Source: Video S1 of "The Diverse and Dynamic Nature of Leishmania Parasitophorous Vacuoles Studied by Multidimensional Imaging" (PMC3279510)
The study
The authors film living mouse macrophages infected with amastigotes (the intracellular form) of Leishmania amazonensis or L. major, and examine the parasitophorous vacuoles (PVs), the membrane-bound host compartments that house the parasites.

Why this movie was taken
It is part of the basic description of L. amazonensis PVs. Host cells are macrophages, apparently bone marrow-derived from mice, given wild-type L. amazonensis amastigotes at a multiplicity of 5. Grey is phase contrast; green is Lysotracker green DND-26, a probe that accumulates in acidic compartments and is used here to identify PVs. It stays in the medium throughout. The parasites carry no fluorescent label. Two recordings appear to be shown one after the other: A, acquisition begun 2 h after infection, and B, begun 96 h after infection. The printed clock is acquisition time (d:hh:mm), not time of infection, and probably restarts in B. The methods give 5-min intervals for this type of time-lapse; the movie may skip some time points. Scale bar 10 µm, redrawn for each part.

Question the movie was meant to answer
What happens to the size, shape and Lysotracker signal of the PVs over time, at early and late stages of infection?

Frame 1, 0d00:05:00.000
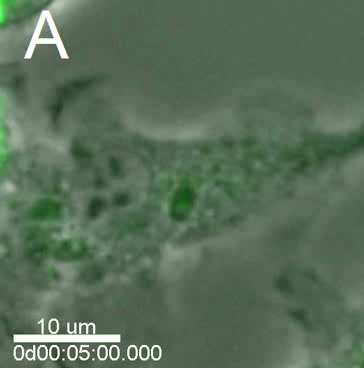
A macrophage normally delivers what it engulfs to lysosomes, where proton pumps acidify the compartment and hydrolases digest the contents. Leishmania amastigotes survive that acid. In other work, L. amazonensis lodges in a phagolysosome-like vacuole that enlarges by fusing with host late endosomes and lysosomes, eventually becoming spacious and often shared by several parasites. Lysotracker, a weak base, is protonated and trapped in acidic lumens, so it reports whether a PV holds its acidity while phase contrast reports its size.

Here, about 2 h after infection, the host is a spread, elongated macrophage. Its nucleus is probably the pale rounded area holding several dark nucleoli. Beside it, a phase-dark oval body about 4 µm long and 2–2.5 µm wide carries concentrated Lysotracker; its size and density fit an amastigote in a tight PV, with no roomy lumen visible around it. Similar labelled bodies on the other side of the nucleus may be further parasites or large lysosomes, which cannot be told apart without a parasite marker. Some of the signal could also come from the amastigote's own acidic organelles. Fainter granular label through the cytoplasm probably marks endosomes and lysosomes, the likely membrane supply for growth. Acidification is therefore already established, while enlargement is not yet evident.

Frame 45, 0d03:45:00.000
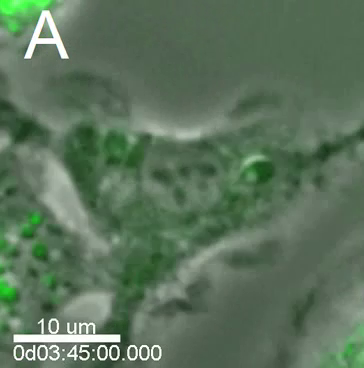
The early PVs stay acidic for nearly four hours while the macrophage reshapes and carries them around, and they gain little or no size. The compact PV first seen beside the nucleus remains on that flank as the cell becomes more triangular. Its dense body still holds Lysotracker and is about 3 µm across, but it now has a phase-bright crescent on one side, and pale patches beside it were already visible about half an hour earlier. This may be the first fluid space opening between parasite and membrane, though rotation, focus or a phase halo could produce it too.

Across the nucleus, the labelled bodies repeatedly regroup without clearly merging, probably through microtubule-based transport. A pale, weakly labelled area has appeared next to them; it could be a fluid-filled vacuole, but its identity is uncertain. Lysosomal delivery may therefore be maintaining acidity before net membrane addition makes these PVs spacious. No fusion event is resolved here.

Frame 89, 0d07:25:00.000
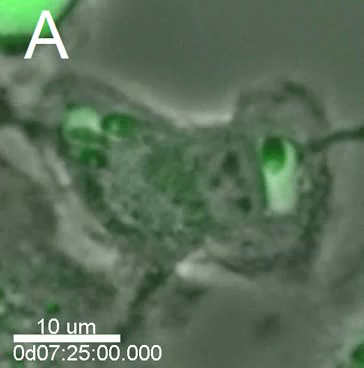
The acidic PVs now begin to become spacious, and growth is abrupt rather than gradual. The PV beside the nucleus is still tight at about 5 h, so the crescent noted at 3:45 was transient or optical. A fluid lumen opens around its amastigote by 5:35, reaches about 4 by 5.5 µm by 6:10, and is drawn into an elongated form of about 7 by 3.5 µm at 7:25.

Membranes stretch only a few percent, so this expansion probably needs added membrane, most likely from late endosomes and lysosomes, with water following solutes inward. No fusion event is resolved. Lysotracker fills the new lumen, so acidity is kept as volume rises.

The dense parasite stays at the PV edge, even after its position shifts from one end to the other, consistent with the membrane attachment known from electron microscopy. Across the nucleus, a second PV opens over the same period while neighbouring bodies stay compact, suggesting that growth is controlled partly by each vacuole.

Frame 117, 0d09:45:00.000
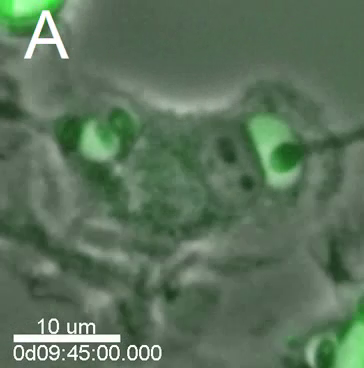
The large PV beside the nucleus now changes shape more than size, which suggests that the burst of growth has slowed and that its membrane is slack enough to be moulded. It goes from narrow to rounded by 8:10, tapers toward the thin cell process near 9:00, then lengthens again to about 7 by 4 µm. Its outline holds steady for about an hour, then gains roughly 15–20% in area near 8:30 and keeps it. This could be another small step of membrane addition or a lasting change in projection. Motors and actin probably tug and squeeze the PV as the macrophage's edge ruffles. Lysotracker still fills the lumen, so proton pumping keeps pace with leak.

The amastigote shifts around this PV, mostly along its edge. At 8:10 lumen surrounds it in projection, but it could still be attached to the membrane above or below.

Across the nucleus, the second PV reaches about 4 µm while compact neighbours press against it and trade places without merging. Contact alone is evidently not enough here. In other work, newly arrived tight PVs touched large ones early but were seen to fuse only by about 12 h, when both were spacious (PMC2998430).

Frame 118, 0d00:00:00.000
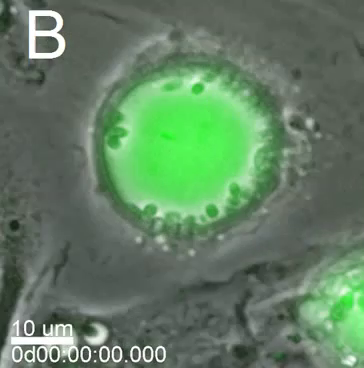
By four days the PV has become the dominant compartment of its host. This is a different macrophage, so its history was not seen. One roughly round PV about 28 µm across holds a single open, Lysotracker-filled lumen, against about 7 by 4 µm for the largest early PV followed. Such an increase in surface needs sustained membrane supply, probably from late endosomes and lysosomes and perhaps from other PVs. Strong label shows that acidity persists in this huge volume, but brightness cannot be read as pH across recordings, and the centre is partly brighter because the lumen is deepest there.

At least ten dense bodies of about 2 µm, fitting amastigotes, line the PV edge while the middle is nearly empty. In other work amastigotes were likewise seen attached to the LAMP1-positive membrane of large shared PVs (PMC2562527). Their number probably reflects replication, with PV fusion a possible contributor. The round outline suggests a fuller, tenser vacuole than the slack early one, with granular host cytoplasm and vesicles pushed around it.

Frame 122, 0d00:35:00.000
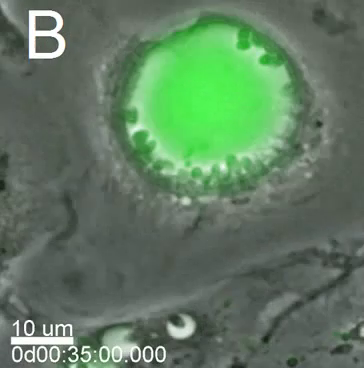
The mature PV stays at about the same size and strongly acidic over 35 minutes while its surface and passengers rearrange. The diameter remains near 28 µm and Lysotracker fills the lumen throughout, so any membrane delivery is too small or too slow to register. The macrophage carries the PV several micrometres, and the PV's outline bulges at one shoulder by 15 min, then is flattened there by 35 min. It is therefore still deformable, less tense than I suggested earlier, probably under actin-driven forces.

The amastigotes remain along the rim, but two neighbours move apart in opposite directions, leaving part of the rim sparse. A cluster farther along slides about 40° away from the same region. Simple spinning in the image plane cannot explain this; probably the membrane flows and carries attached parasites, or the PV also tilts in depth.

A neighbouring infected macrophage, already at the edge of view at the start, pushes closer by 5 min and has almost left view by 25 min. Its amastigotes carry stronger label than the surrounding lumen, suggesting acidic organelles of their own, while paler vacuoles beside its PV stay separate.

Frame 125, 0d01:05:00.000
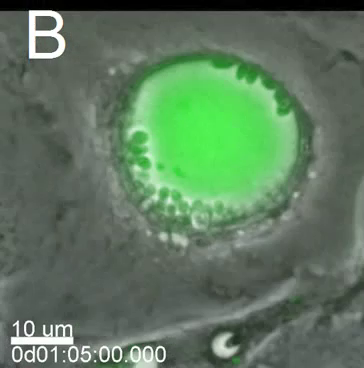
The mature PV holds its size and acidity while its contents turn, which suggests that this stage is a plateau on the scale of an hour. Its diameter stays near 28 µm and Lysotracker fills the lumen, so proton pumping still offsets leak. The shoulder that was flattened has rounded out again, showing that such dents are reversible, probably from shifting cytoskeletal forces.

Amastigotes on opposite sides of the rim now shift in the same rotational sense, by roughly 10–15°. Unlike the earlier divergence, this fits the PV turning as a unit with its parasites attached. Faint bodies projected over the lumen shift further, so tilt or local membrane flow probably contributes.

In the neighbouring macrophage, a 4–5 µm vacuole shows no clear Lysotracker, yet a dense, parasite-sized body moves from one side of its edge to the other. It may be a poorly acidified PV, though its identity is unproven and its phase brightness could mask weak label.

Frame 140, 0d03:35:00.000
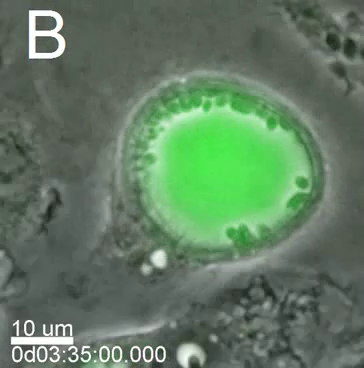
The mature PV stays on its plateau for another two and a half hours, so little net membrane is being added even though the compartment is constantly remodelled. It still spans about 28–30 µm and Lysotracker fills its lumen. The PV tapers, flattens along one flank, rounds up by 2:45, then becomes egg-shaped, as expected if host cytoskeletal forces deform a yielding vacuole.

The amastigotes keep to the rim, but their traffic reverses: one group slides along it until about 2:25, then bodies on that arc drift back. Early on, a group on the flank barely moves while others shift, so the turning "as a unit" I proposed was at best brief. Local membrane flow plus tilt through the focal plane is more likely, and parasites appearing on sparse rim suggest redistribution rather than division.

Host cytoplasm collects on one side, where phase-bright, unlabelled bodies, perhaps lipid droplets, stay outside the PV. The neighbour's small vacuole also remains without clear Lysotracker, so its lack of label is not momentary.

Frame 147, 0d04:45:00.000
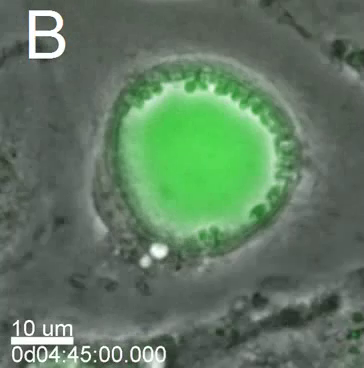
The mature PV turns its parasite lining past the surrounding host cytoplasm while its overall size (about 28–30 µm) holds. Amastigotes leave one flank, crowd along the next arc and fill the sparse gap ahead, and the groups beyond that gap advance in the same sense. The motion is not rigid: the leading row travels roughly 40°, but the trio at the far side only 10–15°. The probable cause is membrane flowing with its attached parasites, with some tilt of the PV, rather than division.

The phase-bright bodies outside the PV do not follow this rotation, so the PV is probably slipping within its macrophage, pushed by cytoskeletal forces, instead of the whole cell turning.

From 4:25 the Lysotracker core becomes somewhat dimmer and broader as the outline changes. A flatter lumen with a shorter light path could explain this, as could a focus shift or bleaching; a slight pH rise cannot be excluded. The lumen nonetheless remains strongly labelled, so acidity is broadly maintained.

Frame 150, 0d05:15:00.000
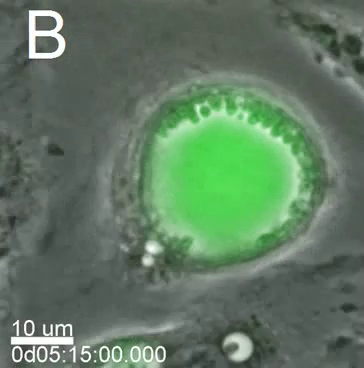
The macrophage carries its PV about 5 µm, and the amastigote lining lags behind, redistributing toward the trailing flank. Parasites on opposite arcs move in opposite senses around the rim: a distinct one on the crowded arc shifts back by roughly 15°, mostly in the first 20 minutes, while the small far cluster advances about 35–40°. The one-way turning in my last note has therefore not continued. The PV probably tilts in depth, or its membrane flows rearward with attached parasites as the vacuole is pushed forward.

Granular cytoplasm and the phase-bright bodies remain on the trailing side, and the bodies hardly move as the PV advances. The PV keeps its size, and its Lysotracker core dims no further, which argues against steady loss of acidity.

The phase-bright vacuole in the neighbouring macrophage comes back into view at 5:05, probably the same one seen earlier: it again holds a dense, parasite-sized body at its edge and carries no more Lysotracker than the cytoplasm around it. It could be a poorly acidified PV, but its identity is unproven, and phase brightness could hide weak label.

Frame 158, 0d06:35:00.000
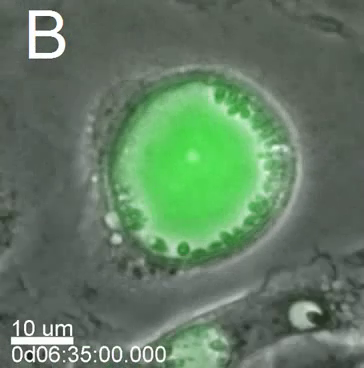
The mature PV's amastigote lining turns again, farther than before and past the host cytoplasm, while its size (about 30 µm) and acidity hold. Over 80 minutes the rear of the crowded row advances roughly 60–70° around the rim with a small setback near 6:05, baring the flank it leaves. The small far cluster spreads into a chain and advances too, but the group beside the phase-bright bodies moves only about 15–20°, closing the gap ahead. The bodies themselves shift by about 10°. Flowing membrane carrying attached parasites, plus tilt, fits this better than rigid spinning.

A 2 µm phase-bright spot, distinct by 6:05, drifts from near the rim toward the projected PV centre. Its slow movement suggests something attached above or below the PV, perhaps a lipid droplet, though a loose, out-of-focus amastigote is possible.

In the neighbouring cells, a PV's lumen carries Lysotracker while the bright vacuole nearby still shows none, so each compartment probably sets its own acidity.

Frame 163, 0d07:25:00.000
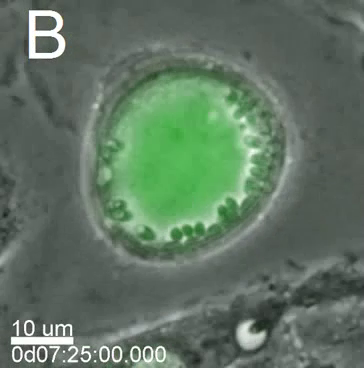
The macrophage spreads its cytoplasm more evenly around the mature PV as the parasite lining settles. The granular pad and phase-bright bodies on one flank thin out after 6:45, leaving the PV near the cell edge. The crowded row advances only about 20°, mostly between 6:55 and 7:15. Beyond it, the bottom group barely moves, while a few amastigotes on the far flank separate and advance about 25–30°. This uneven traffic again favours local membrane flow plus tilt.

The PV keeps its size, but its Lysotracker core dims by about a fifth in one step between 6:45 and 6:55, and again by 7:25, so the earlier levelling-off did not last. A neighbouring macrophage's PV dims by about the same fraction in the first step. That points to a field-wide change in focus or brightness, at least for this step, rather than to acid loss by one PV; the lumen remains clearly labelled.

The bright spot wanders back and forth before nearing the crowded rim, so its attachment is less certain than I suggested. The neighbouring macrophage throws up brief, probably actin-driven ruffles, and its vacuole still lacks clear Lysotracker as the dense body shifts around its edge.

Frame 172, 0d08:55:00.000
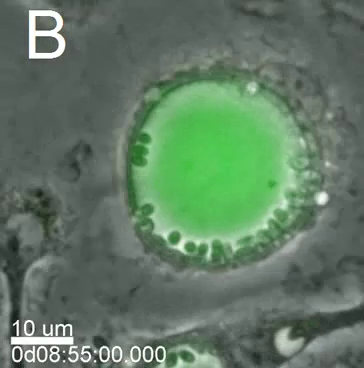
The mature PV turns most of its amastigote lining in one sense and begins to widen slightly, by about 1.5 µm in diameter, mostly after 8:05. A tight group on the thin-walled flank barely moves until 8:05, then strings out, with its leading members advancing to roughly 50° ahead by 8:55. The bottom row advances about 20–25° and the rear of the crowded row about 35°, baring the rim behind it. These unequal speeds still favour flowing membrane with attached parasites, plus tilt.

From 8:25 the macrophage spreads granular, vesicle-rich cytoplasm beyond the bared rim, so its even distribution was temporary. Cytoskeletal traction there could be reshaping and turning the PV, but the movie shows only the coincidence.

The Lysotracker core brightens in one step at 7:35, before the PV rounds up, and then holds steady at about 85% of its 6:45 level. This partial recovery argues against irreversible bleaching or lasting acid loss as the whole cause of the dimming; focus or brightness probably contributed. The later widening could be slow membrane addition, though flattening would look the same.

A small dense body projected over the lumen could be an amastigote on the membrane above or below. In the neighbouring cell, the bright vacuole's dense body seems faintly labelled while its lumen does not, possibly an amastigote with acidic organelles.

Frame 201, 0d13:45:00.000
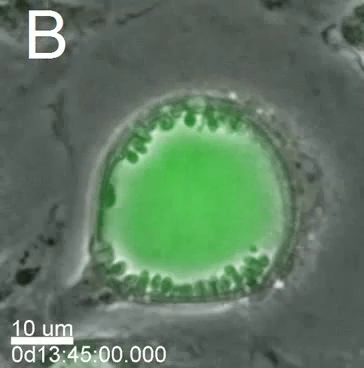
The mature PV is still enlarging slowly, while its amastigote lining spreads around the rim. It now spans about 31–33 µm, against about 28 µm at the start of this recording, so the plateau I described held for about the first eight hours. If the PV is near-spherical, its surface has grown by roughly 20–35%, which probably needs slow host-membrane delivery; flattening could account for part of the increase.

The thin-walled flank's amastigotes first slip back about 25° by 9:15, then lengthen into a row by 10:35. They continue in the same sense to the formerly sparse far rim, leaving one distinct body behind. The crowded row's rear advances only about 45°, mostly by 10:35. Another cluster emerges directly on the far rim by 11:25, probably tilting into focus. Flow plus tilt therefore remains likelier than division, which is not resolved here.

The PV is drawn into a corner toward a cell process at 11:25 and again at 13:45, suggesting traction on a yielding vacuole. Lysotracker still fills the lumen, so acidity persists as volume rises.

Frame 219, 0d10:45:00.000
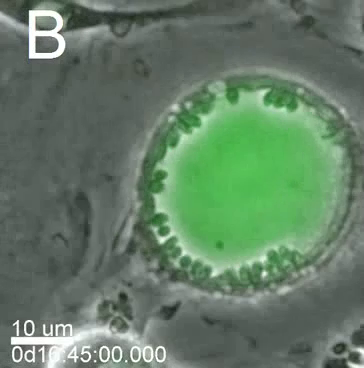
The mature PV rounds up and continues its slow enlargement, to about 34–35 µm, as the macrophage carries it roughly 9 µm from the cell process that had drawn it into a corner. The corner softens by 14:15, but about half the displacement comes in the last 30 minutes. The PV moves toward the flank where granular cytoplasm had spread, and that margin is thin by 16:45. Traction there, with loosening at the rear, probably drives the shift. Rounding explains part of the size gain, leaving only a small membrane addition.

The amastigote lining keeps turning in the same sense. Bottom-row parasites climb the formerly sparse flank, lining it with singles and pairs by 16:45, while the far-rim group strings out toward the opposite flank. The rear of the bottom row advances only about 15–20°. Redistribution by membrane flow and tilt still suffices; no division is resolved.

Lysotracker fills the lumen at similar strength throughout, so neither movement nor rounding causes a visible loss of acidity.

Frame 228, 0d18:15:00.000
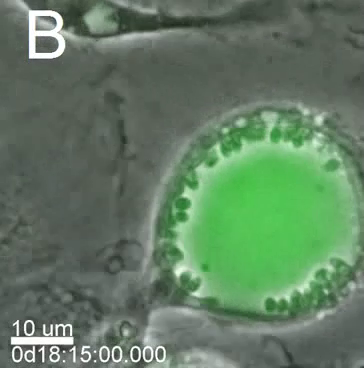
The amastigote lining parts along one margin and slides both ways, so the one-way turning in my last note has given way to divergence. As the macrophage draws the PV into a corner toward its tail from 17:15, the adjoining edge flattens. By 17:45 a parasite-poor gap has opened there. Amastigotes on the tail flank and far rim advance about 20–30° in the earlier sense, while the bottom row shifts about 20° the other way. The PV membrane is probably spreading along this pulled edge, carrying attached parasites apart; tilt could also take some out of focus.

A phase-bright body beside the far rim advances about 20° with nearby amastigotes, mostly by 17:25. Unlike the bodies followed earlier, it suggests that host cytoplasm, at least locally, moves with the PV.

The PV stays near 34 µm and its lumen remains filled with Lysotracker, so this remodelling needs no detectable net growth and costs no visible acidity.

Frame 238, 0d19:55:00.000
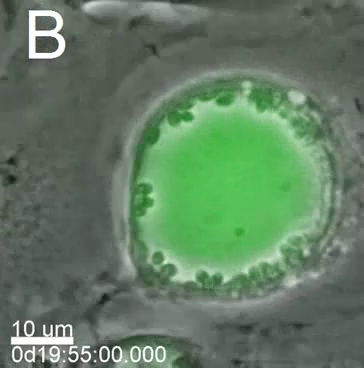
The parting of the amastigote lining reverses within 20 minutes, so that divergence was a transient deformation. By 18:35 the macrophage has drawn the PV off its flattened edge, and parasites from the corner and bottom row line the former gap. Slack membrane flowing back probably carries them together, though some may simply tilt into focus.

As the tail thins after 19:05, the PV rounds up, keeping one flattened flank. Along that flank, the row breaks into separated groups, with a tight cluster of about four by 19:55. Since 18:15 a phase-bright body on the far rim has advanced about 25–30°, mostly after 19:25, again suggesting that nearby host cytoplasm moves with the PV.

At 19:05 an elongated body projects about 4 µm into the lumen from one end. It fits an amastigote anchored by one pole, as known from electron microscopy, but two overlapping or dividing parasites remain possible.

The PV stays near 33–34 µm and full of Lysotracker, so volume and acidity withstand this reshaping.

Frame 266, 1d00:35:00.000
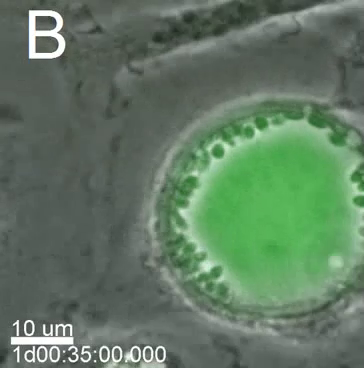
The amastigote lining resumes one-way turning, filling the flank that earlier lay bare and baring the bottom. The tight cluster leaves the flattened flank by 20:15, probably joining parasites farther along the rim. The PV loses its corner toward the tail by 21:25, and from 22:15 the bottom row climbs the rounded flank, lining it by 23:45. The row's rear shifts about 25° by 22:15, then roughly 50° more, leaving the bottom margin nearly empty. This matched filling and emptying favours membrane flow plus tilt over division.

At 22:15 two amastigotes about 3.5 µm long point into the lumen from that flank, supporting attachment by one pole.

From 23:45 to 1d00:35 one phase-bright spot sweeps an arc of about 110° over the projected lumen, in the same sense as the lining, which advances only about 20° meanwhile. It is probably host material above or below the PV, so cytoplasm or membrane there could be moving faster than the rim, though a loose luminal object is possible.

The PV stays about 35 µm across. Lysotracker dims slightly after 22:15 but still fills the lumen, so acidity broadly persists; depth, focus, bleaching or a small pH rise could explain the change.

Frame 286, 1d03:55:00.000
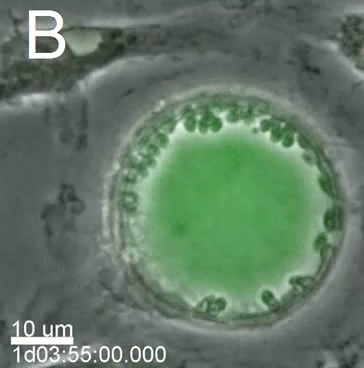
The amastigote lining keeps turning in one sense, now fast enough to refill the bottom that lay bare and to strip the flank behind it. Its rear advances about 15° by 1d02:15, then roughly 40° by 1d03:55. A gap opens near 2:45, when a small group lags behind the row, then narrows. Ahead, parasites leave the opposite flank and spread in small groups along the bottom, mostly after 2:45.

A faint dense body projected over the lumen circles in the same sense, mainly after 2:45. If it is an amastigote on the membrane above or below, the PV surface is turning largely in the image plane, so I gave tilt too much weight for this phase. Unequal spacing still implies local membrane flow.

The macrophage carries the PV about 7 µm, and it stays nearly round at 35–36 µm, so any growth is very slow. Lysotracker dims slightly again but fills the lumen; acidity persists, although bleaching, depth or a small pH rise cannot be separated.

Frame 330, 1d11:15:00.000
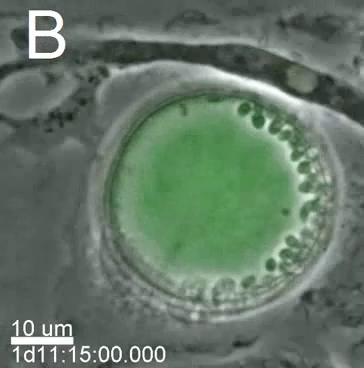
The amastigotes gather onto one side of the mature PV, baring nearly half its rim. The trailing end of the crowded row advances roughly 100–110°, about half of it between 1d06:25 and 1d08:45, then pauses before moving again by 1d11:15. The leading end at the bottom only wavers, so parasites bunch up, often two deep. My view that the PV surface was turning largely in the image plane therefore looks too simple: membrane probably flows toward the crowded flank, with tilt hiding some parasites. A few bodies remain on the bared rim, and a small dense one over the lumen moves back and forth rather than circling steadily.

Granular, phase-bright host material also lies outside the crowded flank, so cytoskeletal forces there could be gathering the parasites. A neighbouring macrophage slides back and forth past the PV, but the row does not reverse with it, which argues against pushing by the neighbour.

The PV stays near 35–36 µm, so growth has stopped or become too slow to register. Lysotracker dims in a step at about 1d09:25 and partly recovers by 1d11:15, yet fills the lumen. Such a reversible step suggests focus or lumen depth more than bleaching, though a brief pH change remains possible.

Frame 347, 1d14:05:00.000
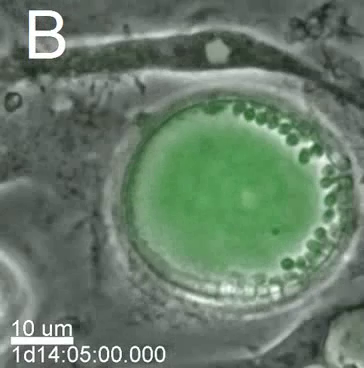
The mature PV keeps its amastigotes gathered on one flank for nearly three more hours, so this asymmetry is stable rather than a passing stage of the turning. The dark parasite near the lower end holds its place, while the trailing end wavers, bunching two deep until 1d13:05. By 14:05 it has strung out into a nearly single row, extending about 15° back, and a small gap has opened beside the flank group. This probably reflects local membrane stretching as the PV changes from round to egg-shaped, about 37 by 33 µm, with its blunt point toward the parasites. No division is resolved, and little net growth is evident.

A phase-bright spot appears near the crowded rim at 13:05 and drifts about 7 µm toward the projected centre, whereas the small dense body moves much less. It is therefore probably host material above or below the PV, though a loose luminal object is possible.

Lysotracker fills the lumen without further clear dimming, arguing against progressive loss of acidity.

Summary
In the *L. amazonensis* PV, host proton pumping probably keeps the lumen acidic while membrane from late endosomes and lysosomes, with water, probably enlarges it. No fusion was resolved. In A, compact bodies already held Lysotracker at 0:05, about 2 h after infection. They stayed tight until about 5 h. Then one PV opened abruptly, reaching about 4 by 5.5 µm at 6:10 and 7 by 3.5 µm at 7:25, and afterwards mainly changed shape to 9:45, with one further small gain near 8:30.

In B, in a different macrophage, one acidic PV about 28 µm across dominated its host. Its size held for about eight hours, rose slowly to about 34–35 µm by about 21 h, then levelled off, measuring about 37 by 33 µm at 1d14:05. Host forces probably dented, cornered and rounded it. Most amastigotes stayed at its rim, probably membrane-attached, as reported elsewhere (PMC2562527). They slid past the cytoplasm with reversals, parted at 18:15, rejoined by 18:35, and gathered on one flank by 1d11:15. Lysotracker dimmed overall, partly in steps that partly recovered, but filled the lumen throughout.

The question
The movie answers partly. Early PVs were acidic before they became spacious, then grew in a burst (A, 0:05, 6:10, 7:25) while keeping label and becoming deformable. The late PV was far larger and rounder. Its projected area rose roughly 35–40%, nearly all between about 8 and 21 h of B, though flattening could contribute. Fast early and slower late expansion fits earlier counts, though those ended at 72 h (PMC2562527). The late PV remained labelled, but its core signal was less than half as bright at the end. The step at 6:55 dimmed a neighbour's PV by the same fraction, about a fifth, so at least that part was probably field-wide. For the rest, bleaching, focus, dilution or a modest pH rise could explain it, and Lysotracker intensity is not calibrated pH. Only one large PV was followed closely at each stage, in different cells, so the intervening growth, the role of PV fusion and typical behaviour remain unknown.

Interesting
1. The amastigote lining moves unevenly and finally becomes one-sided (0d06:35, 18:15, 1d14:05). Attached parasites may ride flowing PV membrane, or gather at preferred contact sites. I am sure of the redistribution, but its cause is uncertain because parasites could tilt out of focus. Three-dimensional imaging of fluorescent amastigotes and PV membrane, with actin or microtubule inhibitors, would test this.

2. A neighbouring cell's bright vacuole holds a dense, parasite-sized body but no more Lysotracker than the cytoplasm around it (0d00:35, 6:35), while a nearby PV is labelled. It could be a poorly acidified PV. My confidence is low, since phase brightness may hide weak label. Labelled parasites, LAMP1 staining and ratiometric pH measurement would decide.

3. In A, two PVs open over a similar period while compact neighbours stay tight. Growth may need a local fusion threshold, though those neighbours could be lysosomes. In other work, tight PVs touched large ones for hours and fused only once both were spacious (PMC2998430). Confidence is moderate for the burst and low for the mechanism. Marked parasites and LAMP1-tagged lysosomes, with and without PIKfyve inhibition, would test it.

